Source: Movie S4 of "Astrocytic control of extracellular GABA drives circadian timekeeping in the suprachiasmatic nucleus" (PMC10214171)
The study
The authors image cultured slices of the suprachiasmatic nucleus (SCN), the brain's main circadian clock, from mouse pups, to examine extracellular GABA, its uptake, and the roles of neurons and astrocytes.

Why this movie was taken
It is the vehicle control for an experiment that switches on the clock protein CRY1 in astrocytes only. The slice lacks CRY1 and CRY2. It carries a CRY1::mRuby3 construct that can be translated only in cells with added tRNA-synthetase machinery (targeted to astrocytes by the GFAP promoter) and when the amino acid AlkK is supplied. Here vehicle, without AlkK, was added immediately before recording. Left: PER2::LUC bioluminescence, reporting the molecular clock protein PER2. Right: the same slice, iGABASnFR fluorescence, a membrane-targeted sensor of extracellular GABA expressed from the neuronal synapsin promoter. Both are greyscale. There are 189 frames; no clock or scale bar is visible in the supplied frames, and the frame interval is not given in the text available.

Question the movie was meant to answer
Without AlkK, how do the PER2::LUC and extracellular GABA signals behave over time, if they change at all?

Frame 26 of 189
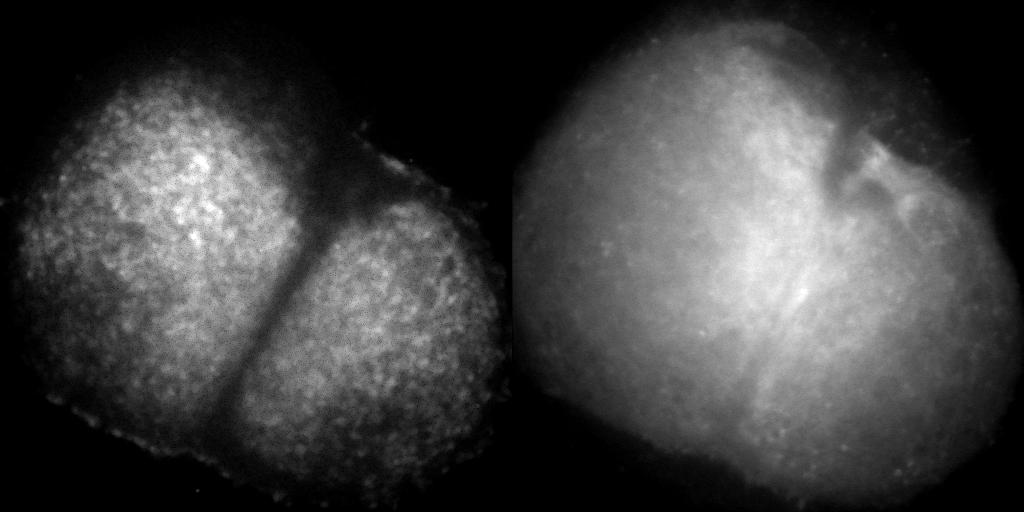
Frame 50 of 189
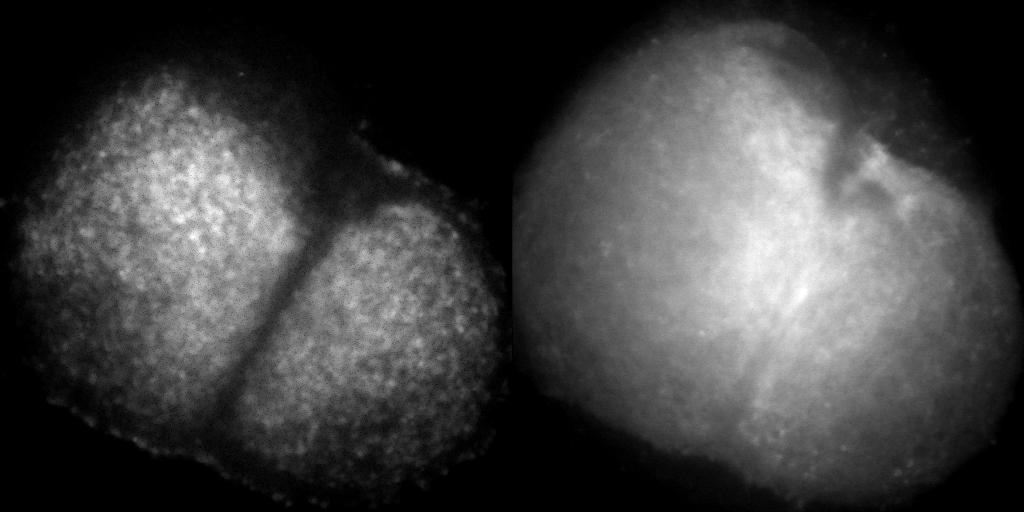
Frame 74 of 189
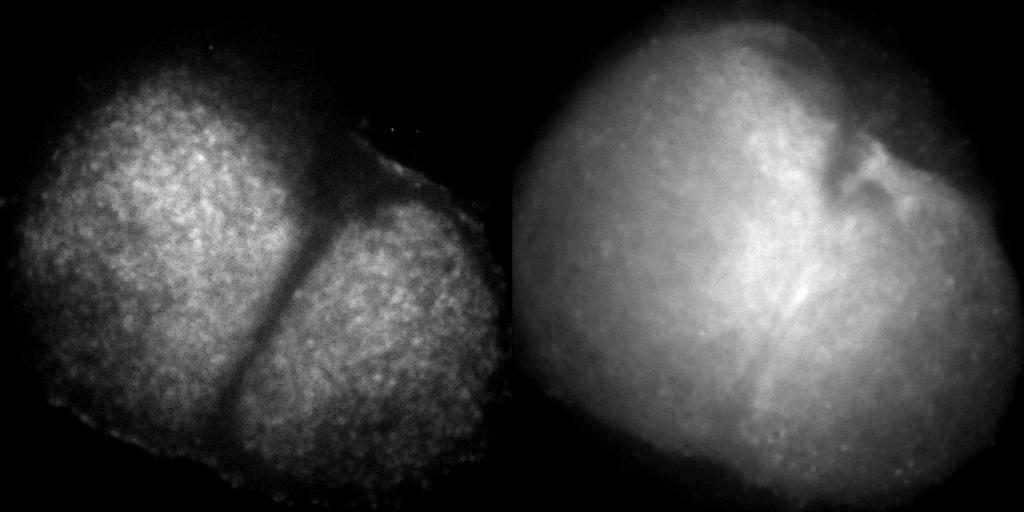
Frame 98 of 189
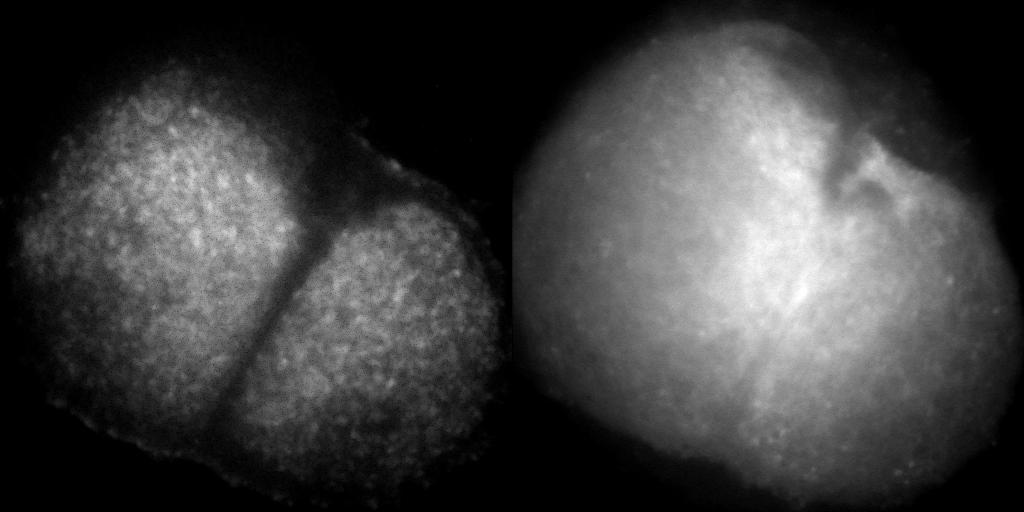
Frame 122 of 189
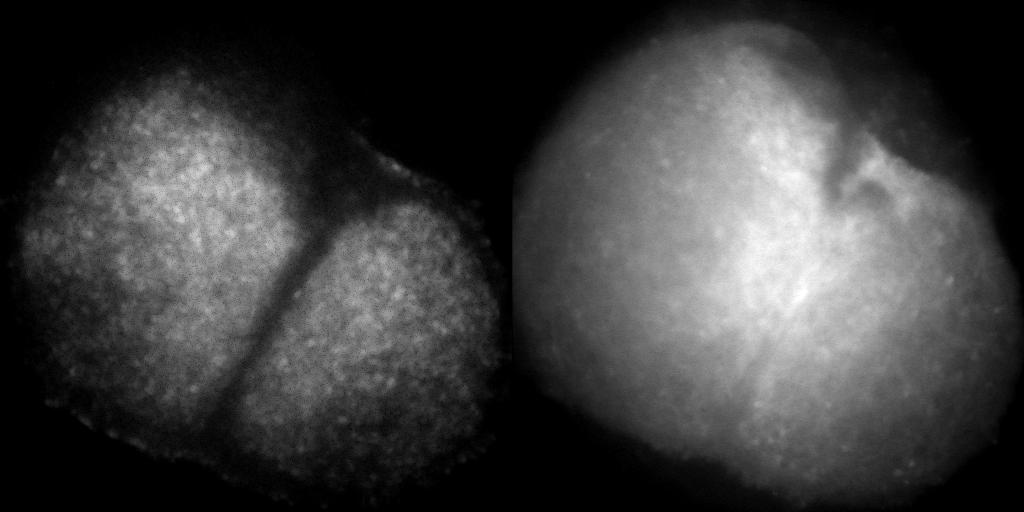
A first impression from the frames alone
One PER2 patch seems to brighten four times at the same place, at roughly daily intervals. Seen: a patch is prominent at frames 22-27, fades by frames 43-50, and returns at frames 65-74. In the contact sheets, brightening at nearly the same place is seen again at frames 108-119 and, more weakly, at frames 162-172. The notes linked only the first two bouts. Rough intervals are 47, 42 and 52 frames, close to a day at the inferred frame interval. Established: single CRY-null SCN cells can still cycle. Inference: this may be a persistent single-cell or small-cluster oscillator inside a tissue with no strong common rhythm. The position match is by eye, neighbours may have taken over, and a patch chosen for recurring could do so by chance.

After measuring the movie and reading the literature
Weak, clock-like PER2 flicker in a CRY-less spot
One cell-sized spot in a brain-clock slice lacking the CRY proteins does brighten about four times at roughly daily spacing, but 61 of 827 sampled spots are at least as rhythmic, about 5% of arbitrary spots pass the same four-bout test, and weak, poorly timed daily cycling of single cells in such slices is already published.

The movie shows one SCN slice without CRY1 and CRY2, given vehicle. PER2::LUC declines with no strong common rhythm. The first reader saw one patch brighten four times. What can be said first is negative: no test singles that patch out, and its cell identity and mechanism cannot be tested here.

The patch exists. A local maximum at about x=200, y=158 is found in 4 of 4 bouts, within about 2 px, and its brightness relative to surroundings varies about 6% s.d. against 0.8% frame noise. At 30 min per frame the quoted intervals are 23.5, 21 and 26 h. It is less tidy than described: bout three is weak and split, the maximum also persists in 3 of 4 gaps, and the daily pattern is lost in a larger circle or a few pixels away. Drift, focus, saturation and repeated frames do not explain it.

Because the patch was chosen for recurring, chance matters. In the same windows, 121 of 2295 arbitrary regions (5.3%) pass the four-bout test, as do 6.1% of red-noise traces. Four near-daily peaks at any phase occur in 7.3% of regions and 8.5% of surrogates. By rhythmicity index, 61 of 827 regions match or beat it. Equally, a real oscillator is not excluded: 28% of injected cycles of its amplitude score no higher.

The field is not quite plain noise. Red noise predicts 31 regions at the patch's index and a damped oscillator 48. Pooled autocorrelation rebounds at 27 h (0.039, CI 0.020-0.059), far below AlkK (0.19) and wild type (0.55), with scattered phases. From this I infer weak, uncoordinated local cycling; neither null fits fully.

The source paper gives only whole-slice measures for CRY-null tissue and calls it arrhythmic (Fig. 5, Fig. S7). The same laboratory described the cell-level picture in 2018: without AlkK, cells in CRY-null slices carrying the switchable construct show poorly defined, weakly coordinated oscillations with dispersed phases. Others report cell-level rhythms persisting after tissue rhythm is lost.

Verdict: real brightness changes at one site, regularity compatible with chance, known biology. One loose end: a roughly 2%, 26.5-28 h modulation in 1 of 2 nuclei survives trimming and detrending changes (p 0.001-0.023). In a single slice, with left/right splitting already known in CRY-null tissue, it is no basis for claiming CRY1 leak.

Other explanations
(1) A true, persistent local oscillator at this spot: about 20%. For: clean bouts 1, 2, 4 at one pixel; injected cycles of the same amplitude give an index like the patch's or lower in 28% of cases, so this is not excluded. Against: split third bout; p=0.03-0.06 after choice by eye, among 827 ROIs; lost at larger radius or 5-8 px away, although a single cell would be small. (2) Purely aperiodic red noise with no circadian element: about 7%. For: neither peak-count test exceeds surrogates. Against: pooled 27-h rebound and about twice the expected number of rhythmic ROIs. (3) Daily instrument, focus or drift artefact: about 2%. For: 24-h steps in fluorescence; patch correlates 0.40 with GABA-channel y shift and -0.33 with x shift. Against: those shifts are under 0.5 px and slow, and local phases are scattered. (4) Neighbouring cells taking over: may contribute to bout 3, but a maximum at about 200,157 is present in 4 of 4 bouts. (5) Shot noise or cosmic rays: excluded by amplitude, duration and the temporal median filter.

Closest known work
PMC6310849 (opened, passages; same lab, 2018): nearest. CRY1,2-null slices with translationally switchable Cry1 and no AlkK, CCD imaging: sporadic low-amplitude aggregate excursions; individual cells with 'poorly defined circadian oscillations that were weakly coordinated'; dispersed phases (R=0.39, n=4). Same biology and near-identical design; there the synthetase was not astrocyte-targeted. Left as new here: only one patch in one slice, which is not a new phenomenon. PMC6301697 (opened): neonatal Cry1,2-null slices, 2 of 8 with left/right splitting (about 32 and 21 h), 6 of 8 synchronised but fast-damping; adults noisy and desynchronised. It also covers a weak nucleus-wide rhythm. PMC8479135 (opened): cites imaging in which adult Cry-null SCN loses the tissue rhythm while cellular rhythms persist in three period clusters. PMC4159586 (opened): states that cell rhythmicity can continue without Cry, citing Maywood 2011 and Ono 2013. PMC5290527 (opened): Cry-null rhythms less robust and more variable. PMC3835422 (opened): cell-level rhythms persist to adulthood while coupling is lost. PMC3161534 (Maywood 2011): not in the open collection.

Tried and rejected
Patch radius 6/12/20 and eight centres; ROI-wide rank tests at all radii; fixed-window and free-phase four-bout counts, red-noise, real-pole and damped-oscillator surrogates, injected cycles. Corrected after checking: an earlier draft said a steady cycle of this size would have been told apart from the patch. It would not: 28% of injected cycles of the patch's amplitude give an index no higher than the patch's. It also blamed the left-nucleus rhythm partly on the starting transient; dropping that did not remove it. GABA in the patch: 0.25% s.d., r=0.36 with PER2, not interpreted because that channel carries about 24-h steps. Phase alignment across the field: none. S4 and S5 look like the same slice rotated (by eye only; not registered).

